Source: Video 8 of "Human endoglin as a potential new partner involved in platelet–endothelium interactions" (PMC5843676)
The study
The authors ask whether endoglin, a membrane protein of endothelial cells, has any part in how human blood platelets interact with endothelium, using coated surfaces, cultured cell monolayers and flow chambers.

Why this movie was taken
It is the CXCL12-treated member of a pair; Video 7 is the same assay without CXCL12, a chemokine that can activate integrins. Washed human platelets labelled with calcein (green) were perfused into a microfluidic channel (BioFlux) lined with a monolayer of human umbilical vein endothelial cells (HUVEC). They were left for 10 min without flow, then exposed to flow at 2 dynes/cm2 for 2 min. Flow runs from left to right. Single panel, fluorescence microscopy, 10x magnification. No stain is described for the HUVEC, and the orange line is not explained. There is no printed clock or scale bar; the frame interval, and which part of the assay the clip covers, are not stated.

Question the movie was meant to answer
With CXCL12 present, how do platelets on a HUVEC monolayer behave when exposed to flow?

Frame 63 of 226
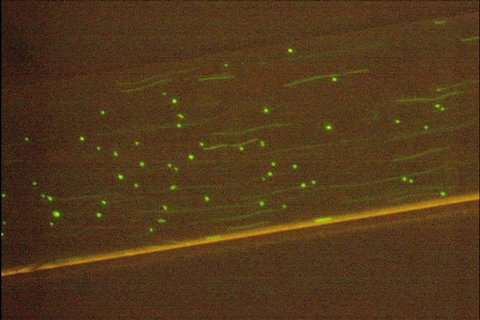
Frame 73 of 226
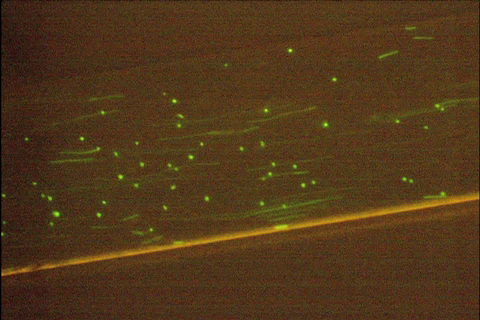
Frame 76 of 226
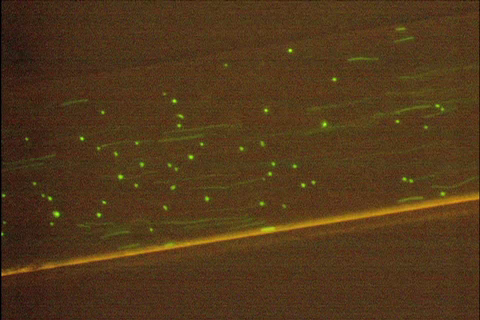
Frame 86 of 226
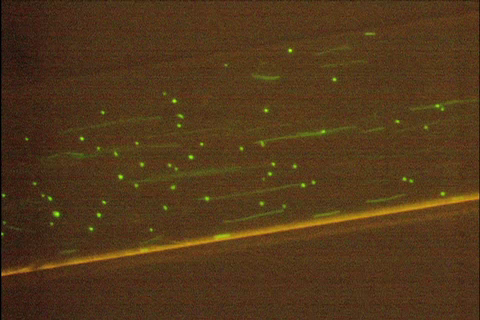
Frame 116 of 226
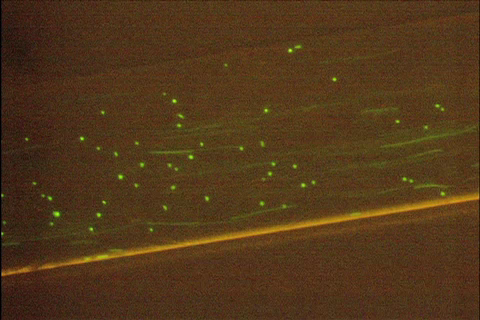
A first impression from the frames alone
Two separate captures use almost the same spot on an otherwise empty stretch of endothelium. Seen: the platelet caught around frames 39-52 creeps to a final resting place at frames 84-86 and leaves by frame 91. At frame 168 a different platelet brakes at that same place, to within about one platelet width, creeps slightly downstream and departs by frame 181. The notes treat these as unrelated events in the open stream. Many other platelets cross empty endothelium without stopping, so a repeat at one spot suggests a local sticky patch, such as a cell border, exposed matrix, a VWF deposit, membrane left by the first platelet, or a bump that brings platelets to the surface. Both holds fail, so the site would brake platelets without keeping them. With only two events, chance is not excluded.

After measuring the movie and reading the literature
Two platelets braked at nearly one spot
In one flow movie two platelets (2 of 6 slow or held ones in mid-stream) braked over overlapping stretches of endothelium and then let go, about 22 recorded exposures apart; the overlap is seen, but chance is not excluded and a sticky spot is untested.

The deciding test for a sticky patch, a label for VWF, matrix or cell borders, cannot be run on this movie. What can be asked is whether two braking events share a place, and whether chance would do the same.

Most images are repeated about three times with blends between, so 226 frames hold about 64-65 exposures. Motion is right to left, opposite to the legend. The stage is steady.

The first object appears at frame 36 and is followed for 16 exposures. It creeps about 18 px downstream, steps sideways, ends at (323,131) and is gone by frame 92. It roughly doubles in brightness after another bright object touches it near frame 46, so it may be a small cluster, or it came into focus. About 22 exposures later the second object is seen in two exposures: a short bar through the first one's last place, then a dot 7-8 px downstream with a tail leading away. The tracks touch, but the resting points are two image widths apart, and the second rests 26 px from where the first was caught. The first reader was right about overlap and release, and too precise about the same place.

These are 2 of 6 slow or held objects that I listed by hand in the open stream. Uniform random placement makes some pair touch in 3-6% of trials, which speaks against pure chance. Placement along bright low-travelling streaks gives 7-12%, and confinement to the lane where most events occurred gives 37%, though that lane was chosen afterwards. Streaks cross the place in 10 other exposures; the four viewed did not stop. They are dimmer than the second object and may travel too high to test the surface. No calcein stayed there. No distinct structure lies there, but a cell-like outline is about 10 px away.

In 0 of 3 other testable movies was a place used twice. Video 7 showed one short slow object; BSA and endoglin showed none. With one field each and unequal sampling, this is weak evidence.

The simplest account is known biology: stop-and-go platelet movement on temporary bonds, described on VWF; VWF strings on HUVEC can give discrete anchors. The source paper counts retained platelets; in the passages and figures examined, including Supplemental Fig. 1C-D for this experiment, it reports no temporary holds or shared site. Overlap and release are seen; cause is untested. I score it low.

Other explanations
1. Local sticky patch (VWF deposit, exposed matrix, cell border): about 20%. For: the overlap; only 3-6% under uniform chance; cells in the paper's flow-channel merged images look scattered with gaps. Against: 2 events only, B pauses for about two exposures, resting points differ by two image widths, other streaks pass. Deciding test (labels) not available.
2. Surface relief steering platelets to the wall: about 15%. For: paths over HUVEC undulate while those on endoglin coating look straight by eye; a cell-like bright outline lies about 10 px away. Against: no distinct structure at the site (40th percentile of the open stream; that measure repeats only moderately between halves of the movie, r 0.54).
3. Residue left by the first platelet: about 5%. Against: between the events the site reads 8.7 against 8.8 +/- 0.7 in the ring; it was if anything brighter before A came (10.5 against 8.7 +/- 1.2). Membrane without calcein would be invisible.
4. Display artefact (repeated or blended frames, ghost of A): under 1%. About 22 exposures separate the events and B is absent through frame 165.

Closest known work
Nearest opened: PMC5527092, passages on stop/start translocation of platelets on purified VWF as GPIb-VWF bonds form and break. Same: creep and temporary contact. Differs: pure VWF, arterial shear, whole blood, no repeat-site analysis in the passages read.
PMC5742325 (opened): washed platelets on TNF-stimulated HUVEC at 2.5 dyne/cm2, attached along endothelial VWF strings, i.e. discrete anchoring places. Same: cell type and shear range. Differs: stimulation, VWF stained, fixed endpoint, no serial captures at one point.
Left as new: only one unexplained overlap of two temporary contacts on CXCL12-treated HUVEC.
PMC10503216 (search result only, checks, not opened): endothelial hotspots for neutrophil diapedesis.
PMC10374106 (search result only, a check, not opened): wall geometry altering red-cell migration.
PMC5843676 (the source, passages read): tethering and rolling in general terms.

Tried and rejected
Ghosting or repeated-frame artefact: rejected. Stage drift: rejected. Calcein residue at the site: none found. Structure exactly at the site: none found in red-channel texture; the bright line seen near the site in the all-frame mean was rechecked without the A and B frames, and a cell-like outline remains about 10 px away. Matching the field to Supplemental Fig. 1C: no match recognised. The compact-object detector recovered visible cases (the 18-exposure capture at 93,229 and the departure of 119,181). Limits: it is threshold-based; the six events were chosen by hand after seeing the movie, exclude those near the channel walls, and S3 and S5 are joined partly by eye; S5 brakes beside an attached platelet.

